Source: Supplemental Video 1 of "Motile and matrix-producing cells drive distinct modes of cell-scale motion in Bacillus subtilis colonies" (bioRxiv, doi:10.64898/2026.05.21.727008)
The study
The authors embed 1 µm fluorescent beads, about the size of a cell, in growing B. subtilis colonies on 0.5% or 1.5% agar (MSgg medium). They track the beads as passive reporters of local cell motion, and compare wild type with mutants locked into a motile or a matrix-producing state.

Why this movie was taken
It is an example of a tracked bead movie from a ΔsinI colony on 0.5% agar. In ΔsinI, matrix genes stay repressed and all cells are in the motile state. Single fluorescence panel: beads are white on black, and the computed trajectories are drawn over them in colour, with colours separating tracks. The cells are not visible. The methods give a 10x objective and fast imaging every 0.02 s for 3-10 s. The printed clock runs from 0 to about 9.6 s over 294 file frames, about 0.033 s per file frame, so the file's spacing may differ from the stated rate. Scale bar 100 µm.

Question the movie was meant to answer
How do beads embedded in a colony of motile-only cells move over several seconds, what shapes do their paths take, and do all beads behave alike?

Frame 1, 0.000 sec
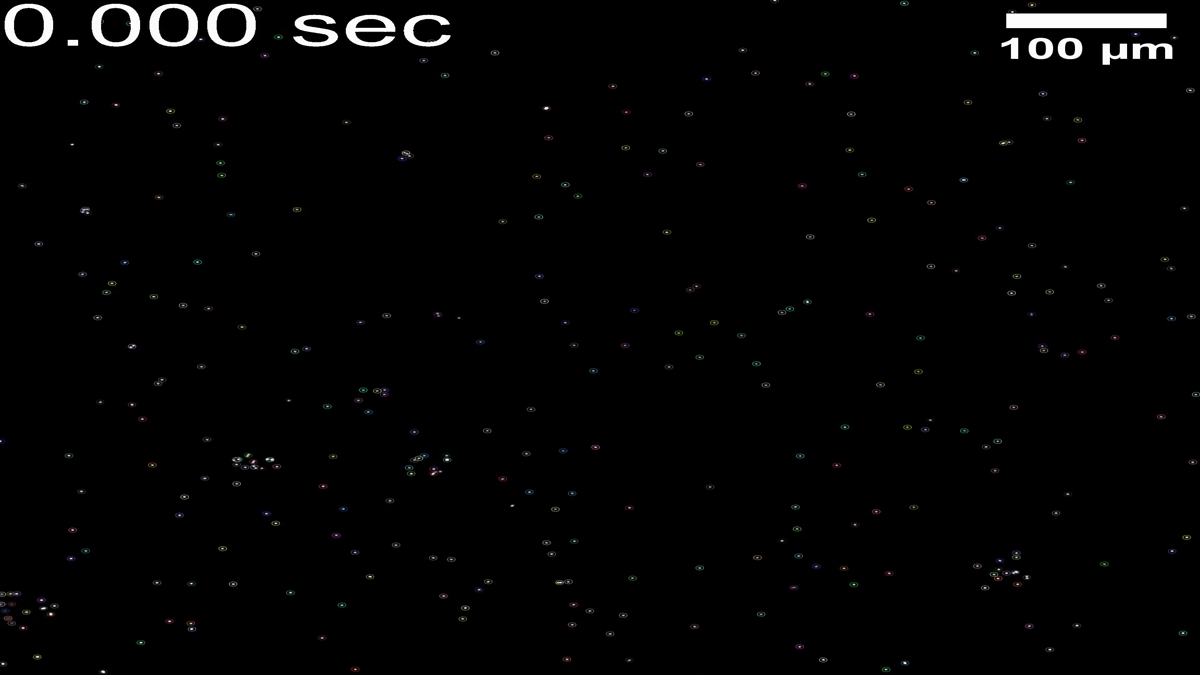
The colony being filmed is a dense population of *B. subtilis* rods locked into the motile state. Normally SinI binds and inhibits SinR in a subset of cells, releasing the operons for exopolysaccharide and TasA fibres. Without SinI, SinR keeps those genes repressed, so the cells make little of the matrix that would glue them together. From other work, such cells are mostly separate and swim with rotating flagella, and soft 0.5% agar probably supplies enough water for them to do so. Swimming neighbours push on a cell-sized bead by collision and by stirring the fluid, so its path reports local cell motion. Heat alone would move a free 1 µm bead only about 4 µm in 10 s in water, and less in a crowded colony; long or directed paths would therefore need active pushing or flow, whereas trapped beads would jiggle in place.

At time zero the colony holds a few hundred beads, mostly single and tens of micrometres apart, so many sites are sampled independently. A few tight groups may be beads that stuck together or were gathered in one pocket. No paths have accumulated yet, so this frame gives the reporters' starting positions but cannot show whether the unseen cells are swimming, flowing or still.

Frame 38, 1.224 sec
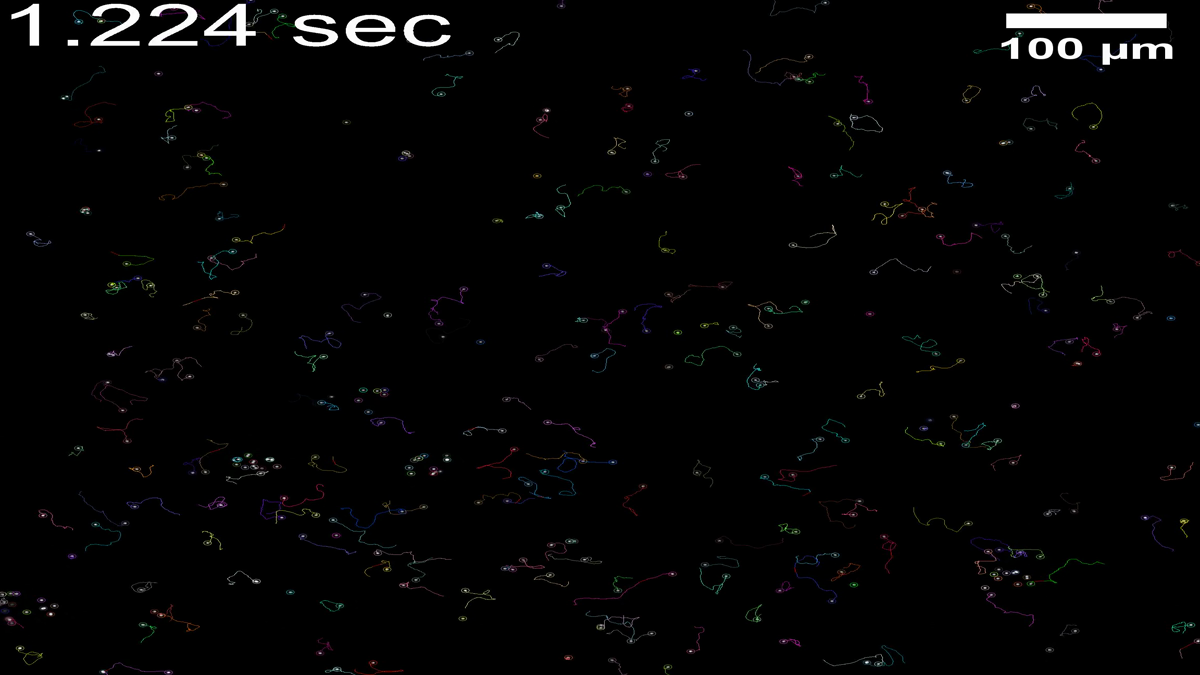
The motile cells are actively driving most of the beads, and quickly. Within about 0.25 s the typical moving bead has already gone about 8 µm, and by 1.2 s many paths span roughly 15-40 µm and a few 50-70 µm. Heat would move a free bead only about 1.5 µm in that time, so swimming cells, or the fluid they stir, must supply the push. Moving beads typically go about 35 µm per second, at or above the swimming speed of single *B. subtilis* cells in other work (median about 19 µm/s from liquid, 31 µm/s from swarms [PMC7298715]).

A path usually runs smoothly for only about 0.1-0.2 s, then bends, hooks, loops or reverses. Neighbours head different ways and their motions average out to almost no drift, which rules out colony-wide flow. Short-lived local swirls of swimming cells are a probable cause, though the cells are unseen.

Not all beads respond: about a fifth, including the tight groups and some singles, barely move while neighbours travel past. They are probably stuck to the agar or in a locally jammed pocket, since every cell here carries the same mutation.

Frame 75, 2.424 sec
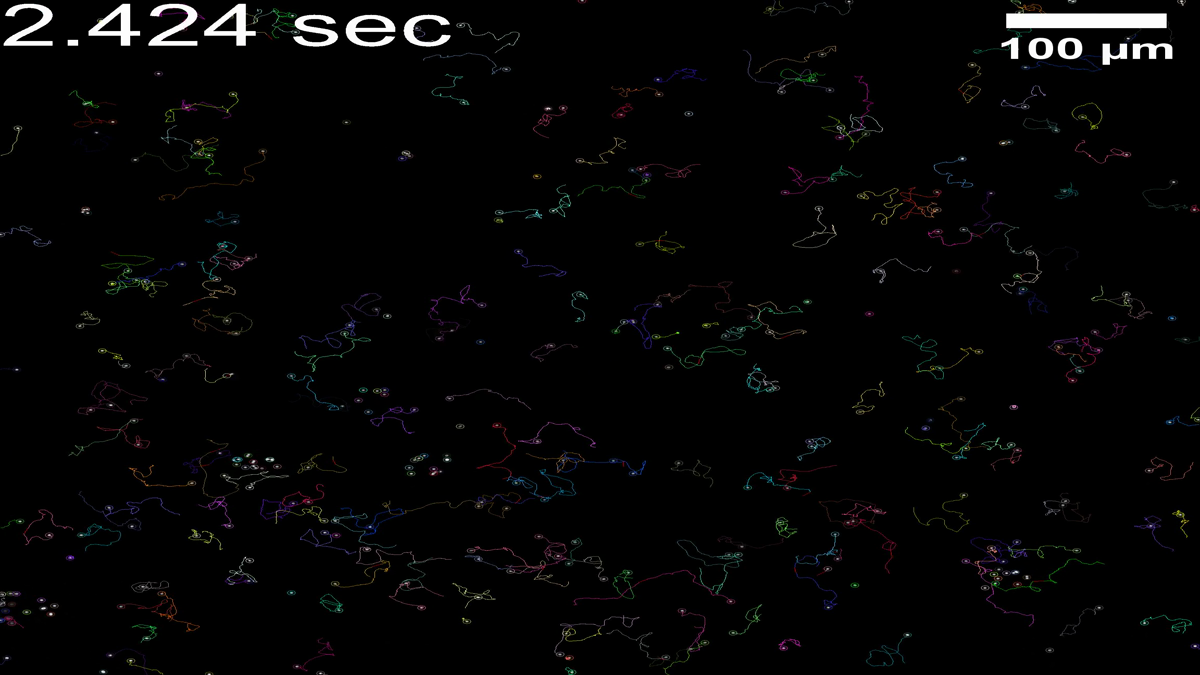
The motile cells keep stirring the colony, but their push on any one bead has a short memory. A bead's heading is mostly lost within about 0.1-0.2 s and almost wholly by 0.3 s, so paths bend, loop or double back over old ground. Although the elapsed time has doubled, many paths still span only about 20-60 µm and look more tangled; a few reach further. Motion is therefore directed over the first tenths of a second and then increasingly like a random walk with large steps. Brief swirls carrying beads before breaking up would explain this; in other work, jets and vortices in *B. subtilis* swarms typically last about 0.2 s and are about 10 µm in size [PMC4598630].

The grouped beads keep fixed positions and gaps of several µm while a mobile bead travels right beside one group. This favours attachment to the agar over clumping or a jammed pocket, which I considered earlier.

Some paths disappear and new ones start, probably because beads leave or enter focus, or tracking loses them, so the longest journeys may be cut short.

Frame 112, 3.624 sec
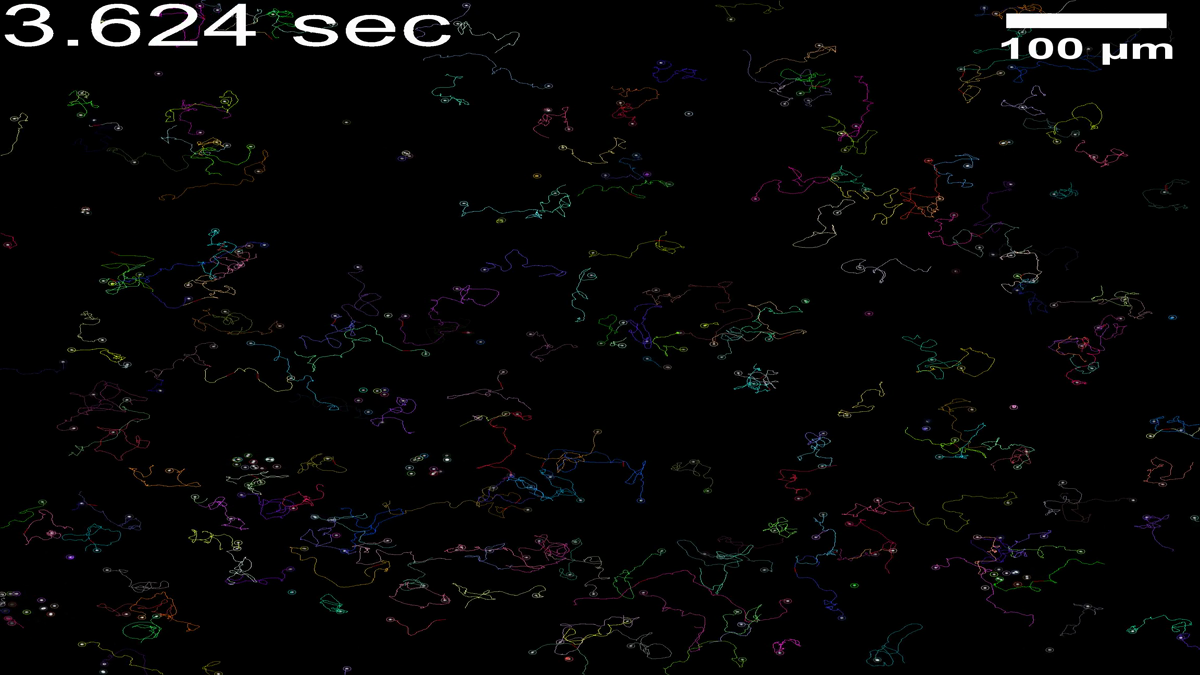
The motile cells keep up their stirring, and beads a few tens of µm apart move independently. Some neighbours moved in opposing directions over this interval; in such pairs one bead crossed roughly 30-40 µm and arrived close to where the other had been about a second earlier. Drift of the colony as a whole cannot do this, but no shared counterflow is needed either: bead velocities agree only within about 6 µm, tend to oppose at roughly 10-20 µm, and are unrelated beyond that. This is what swirls 10-20 µm across would produce.

The push also comes in bursts: one bead covers about 20 µm in a quarter of a second, then moves less than 4 µm in the next 0.2 s. Perhaps a swirl collapsed around it.

One bead among crossing tracks appears to come to rest near 3.0 s and then holds its place, so a driven bead can probably be captured, perhaps by sticking. The fixed groups still hold their places, as expected for beads attached to the agar.

Among mobile beads, some roam while others retrace a patch only about 15-25 µm wide; confinement, a lasting eddy or chance could each do this.

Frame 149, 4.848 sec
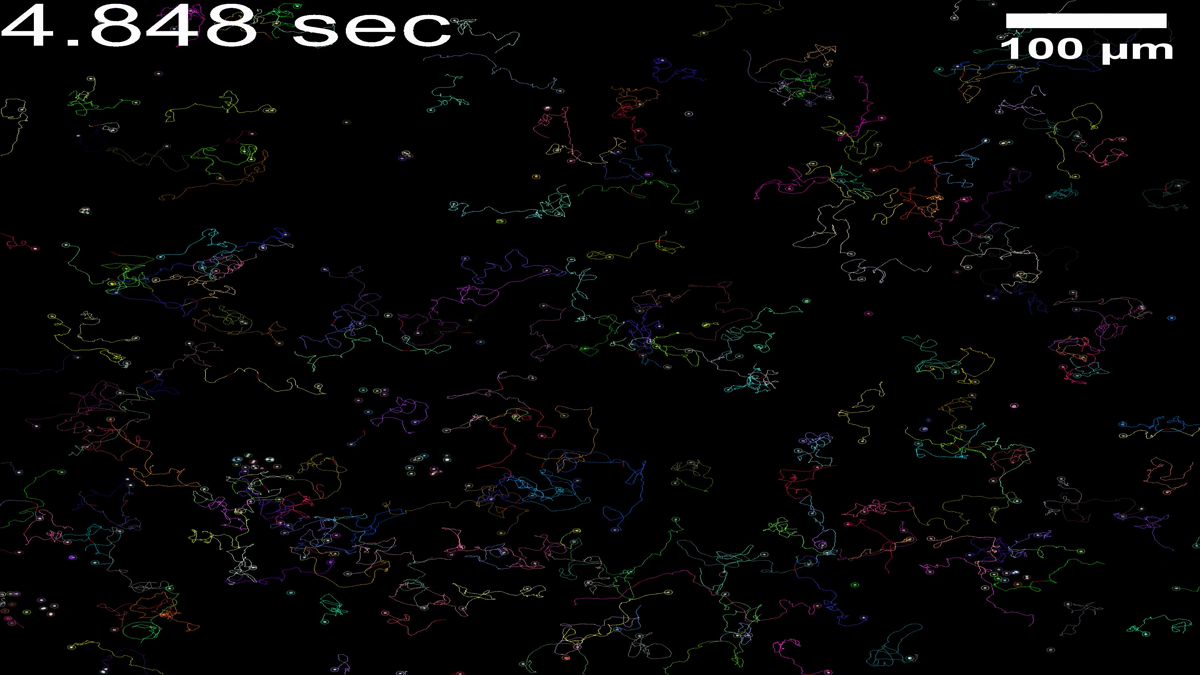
The motile cells go on stirring without visible slowing or a shared direction, and the stirring carries beads apart. Some beads that began a few tens of µm from each other move 25-35 µm in roughly opposite directions over this interval. The push still arrives in bursts: one bead gains about 47 µm along nearly one heading in 0.6 s, starting near 4.2 s, far faster than its long-term progress could be.

A bead holding one heading at 30 µm/s would be about 145 µm away by now, yet most paths span less than 100 µm and net displacement is typically about 40 µm. A heading memory of only about 0.13 s gives roughly that distance, so the beads behave as random walkers whose steps are a few µm long, although broken tracks hide some long journeys.

Several beads still retrace patches about 15-30 µm wide, while neighbours roam. Heat would move a free bead only about 3 µm in this time, so these beads are driven. A random walk with steps this short leaves some beads in small patches by chance, so neither a pocket nor a lasting eddy is needed. The grouped beads and several isolated ones remain fixed, consistent with attachment to the agar.

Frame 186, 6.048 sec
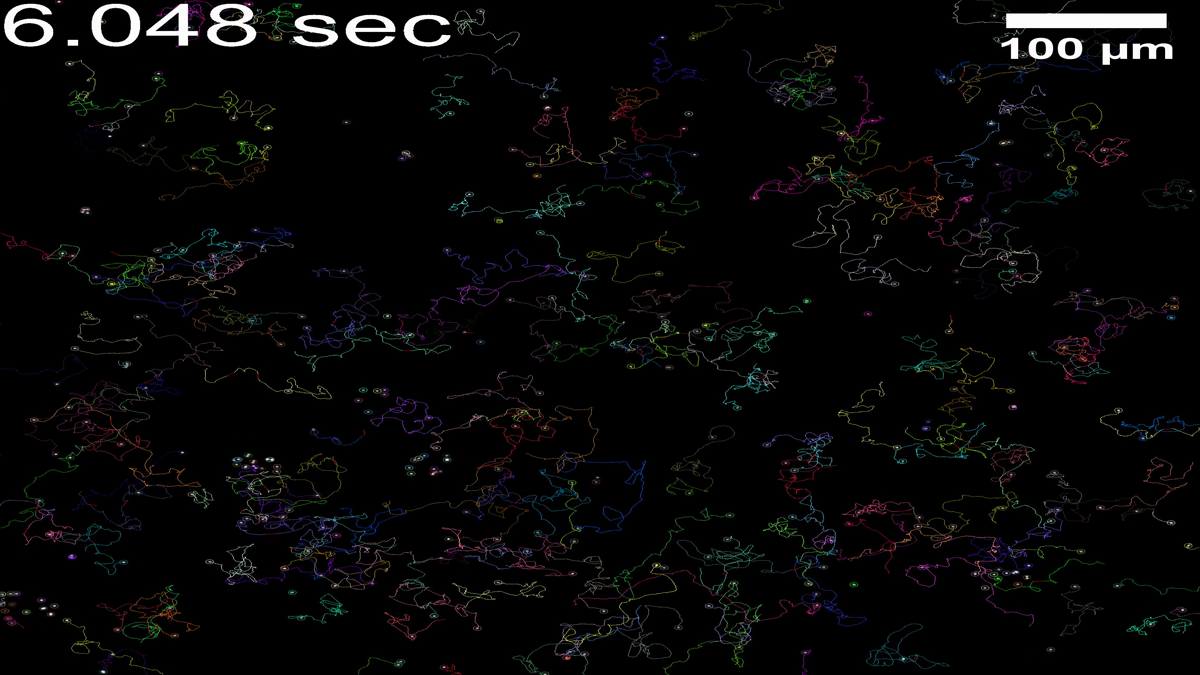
The motile cells keep driving the beads without clear slowing, but the length of each push varies. A few beads travel about 20 µm along nearly one heading in roughly 0.6 s, then stall for about 0.2 s before their tracks are lost; the longest runs cover about 40 µm in that time. Such runs last several times longer than the typical 0.13 s heading memory, so that figure is an average over many short pushes and a few long ones. Perhaps these beads rode a longer-lived stream of swimmers. Meanwhile beads about 40 µm apart move in unrelated directions, sometimes opposite, again as expected of local currents rather than colony drift.

Containment is often temporary: several beads that had been looping in patches about 15-35 µm wide move 15-30 µm beyond them during this interval. For these beads a random walk or a decaying eddy fits better than a sealed pocket, although others still retrace small patches.

Several tangled tracks vanish near a fixed group while the group itself stays in place. Their loss probably reflects beads leaving focus or failed linking, so it does not show that local stirring stopped.

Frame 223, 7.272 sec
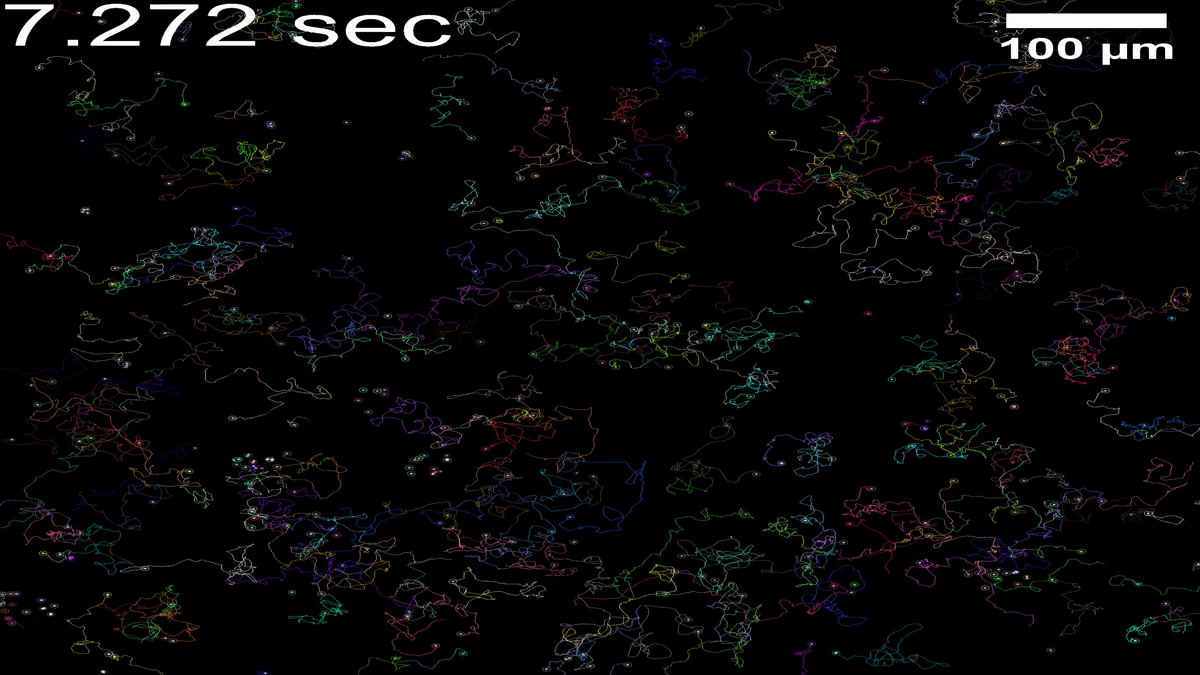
The motile cells are still stirring without clear slowing, and occasionally they carry a bead on one long run. A bead that had been tangled in a small patch is swept out of it, covers about 52 µm along a nearly straight path in about 0.84 s (roughly 60 µm/s), and then doubles back by about 7.3 s. That is far longer than the usual heading memory, so a stream of many aligned swimmers probably held together around it; the escape also shows that its patch was not a sealed pocket.

Two beads roughly 25-30 µm apart travel the same way for nearly 20 µm within the first 0.65 s. This does not show a shared stream: at that separation bead pairs run parallel no more often than beads 100 µm apart do, so chance alignment explains it.

The bursts persist: another bead gains about 20 µm in a quarter of a second, then moves less than 4 µm in the next 0.2 s. Other beads still hook and loop within about 25 µm, while the attached groups stay fixed. More tracks vanish, including tangled ones, so the surviving paths undersample both roaming and contained beads.

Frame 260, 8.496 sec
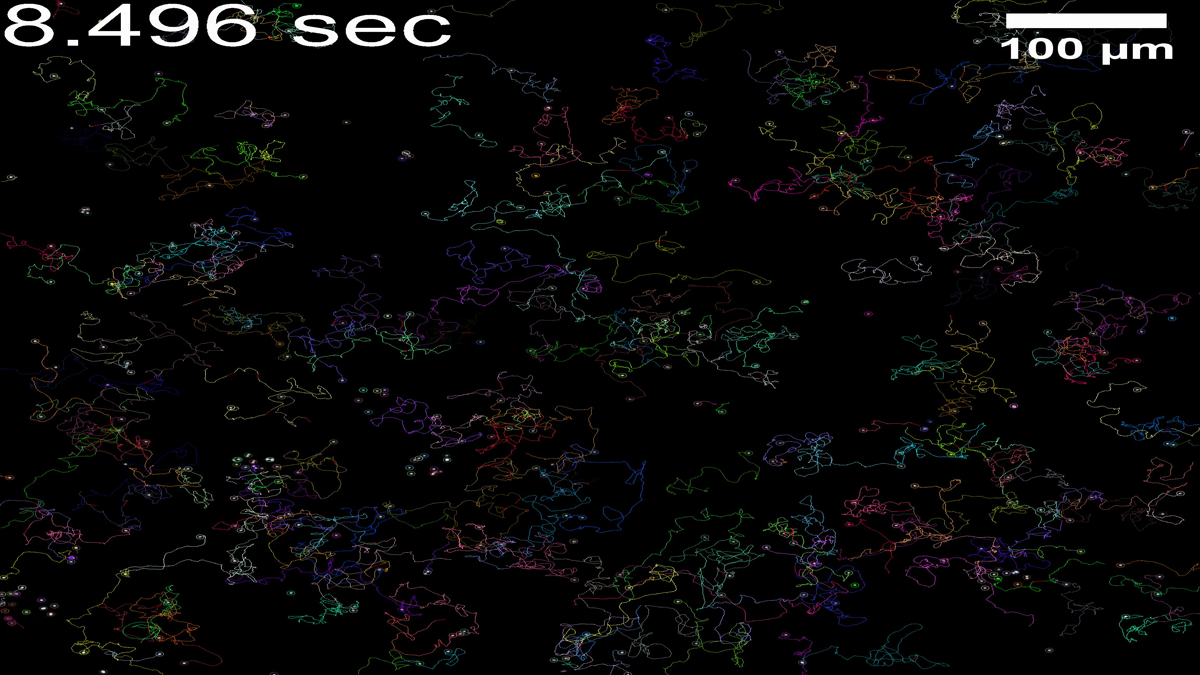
The motile cells still drive the beads in strong but uneven bursts, with no clear slowing after 8.5 s. One bead travels roughly 53 µm along a gently bending path by about 8.1 s, then turns sharply and has come back about 10 µm by 8.5 s. Its average speed during the run, about 60 µm/s, is about twice that of single *B. subtilis* cells taken from swarms in other work (median 31 µm/s [PMC7298715]). Collective flow from many aligned swimmers is therefore a better explanation than pushing by one cell; the sharp turn probably marks that stream breaking up and the bead passing into another current.

Most beads have no such luck: they move a few µm to some 20 µm before turning partly back, so a strong push need not give lasting progress. The grouped beads and several singles remain fixed, still consistent with attachment. Long, looped tracks vanish and short new ones start, so the tracks still undersample both long journeys and containment.

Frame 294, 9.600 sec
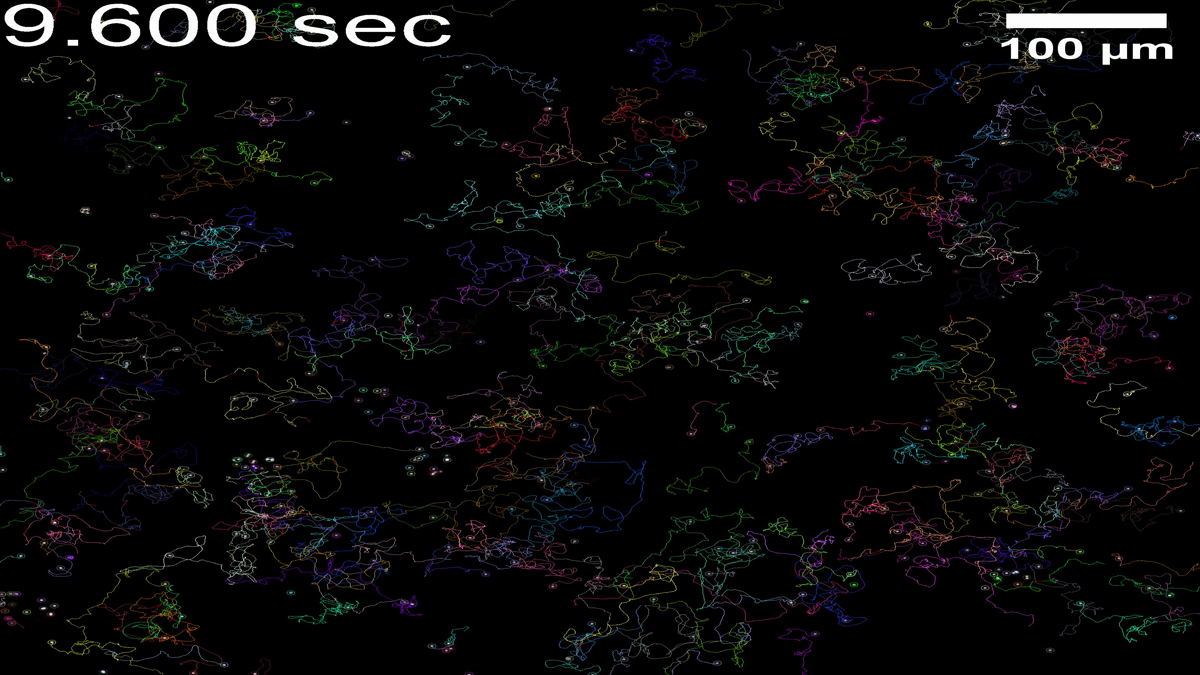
The motile cells are still stirring hard as the movie ends. The longest run of this interval carries one bead about 55 µm along nearly one heading in 1.1 s, right up to one of the fixed groups, whose beads do not shift at all. Active currents therefore reach the fixed beads, which strengthens the case that those are attached rather than sitting in still fluid.

A push can also seem to reach neighbouring beads at different times: of two beads about 15-20 µm apart, one moves roughly 12 µm and nearly stops, and then the other moves about 15 µm the same way. A swirl that shifts sideways could do this, but two separate bursts are as likely, since beads that far apart do not move in step.

Several looped tracks vanish and short ones start, so displacement remains undersampled. Most of the grouped beads and some singles have not moved since the start.

Over 9.6 s, then, motile-only cells move beads unequally: short smooth runs, stalls and reversals build wandering paths, a few long runs break the pattern, and a fixed minority barely moves. Local, short-lived collective flow fits best, though the cells themselves are unseen.

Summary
In ΔsinI, SinR keeps the matrix genes repressed, so the colony consists of motile cells with little matrix to bind them. Their swimming probably sets the surrounding fluid and neighbours in motion, and beads report that stirring. At 0 s the beads show only starting positions. By 1.2 s many paths span 15-40 µm, far beyond the roughly 1.5 µm expected from heat. By 2.4 s the early smooth runs have bent, looped and doubled back, because a bead's heading is mostly lost within 0.1-0.2 s. Bursts alternate with stalls throughout, and one bead appears to come to rest near 3.0 s and stay. Rare long runs stand out: about 52 µm between 6.1 and 7.0 s, 53 µm by 8.1 s and 55 µm from 8.5 to 9.6 s. The two faster ones average about 60 µm/s, roughly twice the speed of single swarm cells in other work [PMC7298715]. Moving beads show little slowing (about 37 to 34 µm/s), while the grouped beads and some singles barely move. Short-lived local currents made by many swimmers fit best, but the cells are unseen, and lost tracks hide some journeys.

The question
Most beads move actively, tens of µm within seconds, without a shared direction. Their paths are smooth for 0.1-0.2 s, occasionally for a second, then hook, loop, reverse or stall, building random-walk-like tracks. The beads do not behave alike: about four in five are driven and about one in five is fixed. Among the driven beads, roaming and looping within 15-30 µm are probably two ends of one random walk rather than separate classes. The movie answers clearly on path shapes and on the split between driven and fixed beads (compare 0, 2.424, 4.848 and 9.600 s). It answers only partly on mechanism, because tracks break and this movie shows no non-motile or matrix-producing colony.

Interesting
1. Fixed beads persist among active neighbours, with groups keeping their spacing from 0 to 9.6 s even when a fast bead arrives beside one. They may be attached to the agar, so immobility need not mean matrix; the bead that came to rest near 3.0 s may show such capture. The companion phase-contrast movie of ΔsinI also has both moving and fixed beads in a dense cell layer. Immobility is certain, attachment moderately so. Confocal depth imaging and non-stick beads would test it.

2. Beads move together only within about 6 µm, tend to oppose each other at 10-20 µm, and are independent farther apart. This suggests swirls about 10-20 µm across, close to the size of about 10 µm and lifetime of about 0.2 s reported for *B. subtilis* swarms [PMC4598630]. Such swirls could mix nutrients and signals locally. Confidence in the short range is good, in the mechanism moderate. Labelled cells and a flagellated but motor-dead mutant would test it.

3. Some beads loop in small patches for seconds and many later leave. A random walk with 0.1-0.2 s memory predicts at least as many such beads, so pockets or lasting eddies are not needed. The rare runs lasting about a second are harder to explain and may be jets. Confidence is moderate for looping, low for jets. Simultaneous imaging of cells and beads could ask whether aligned swimmers surround a bead during a long run.

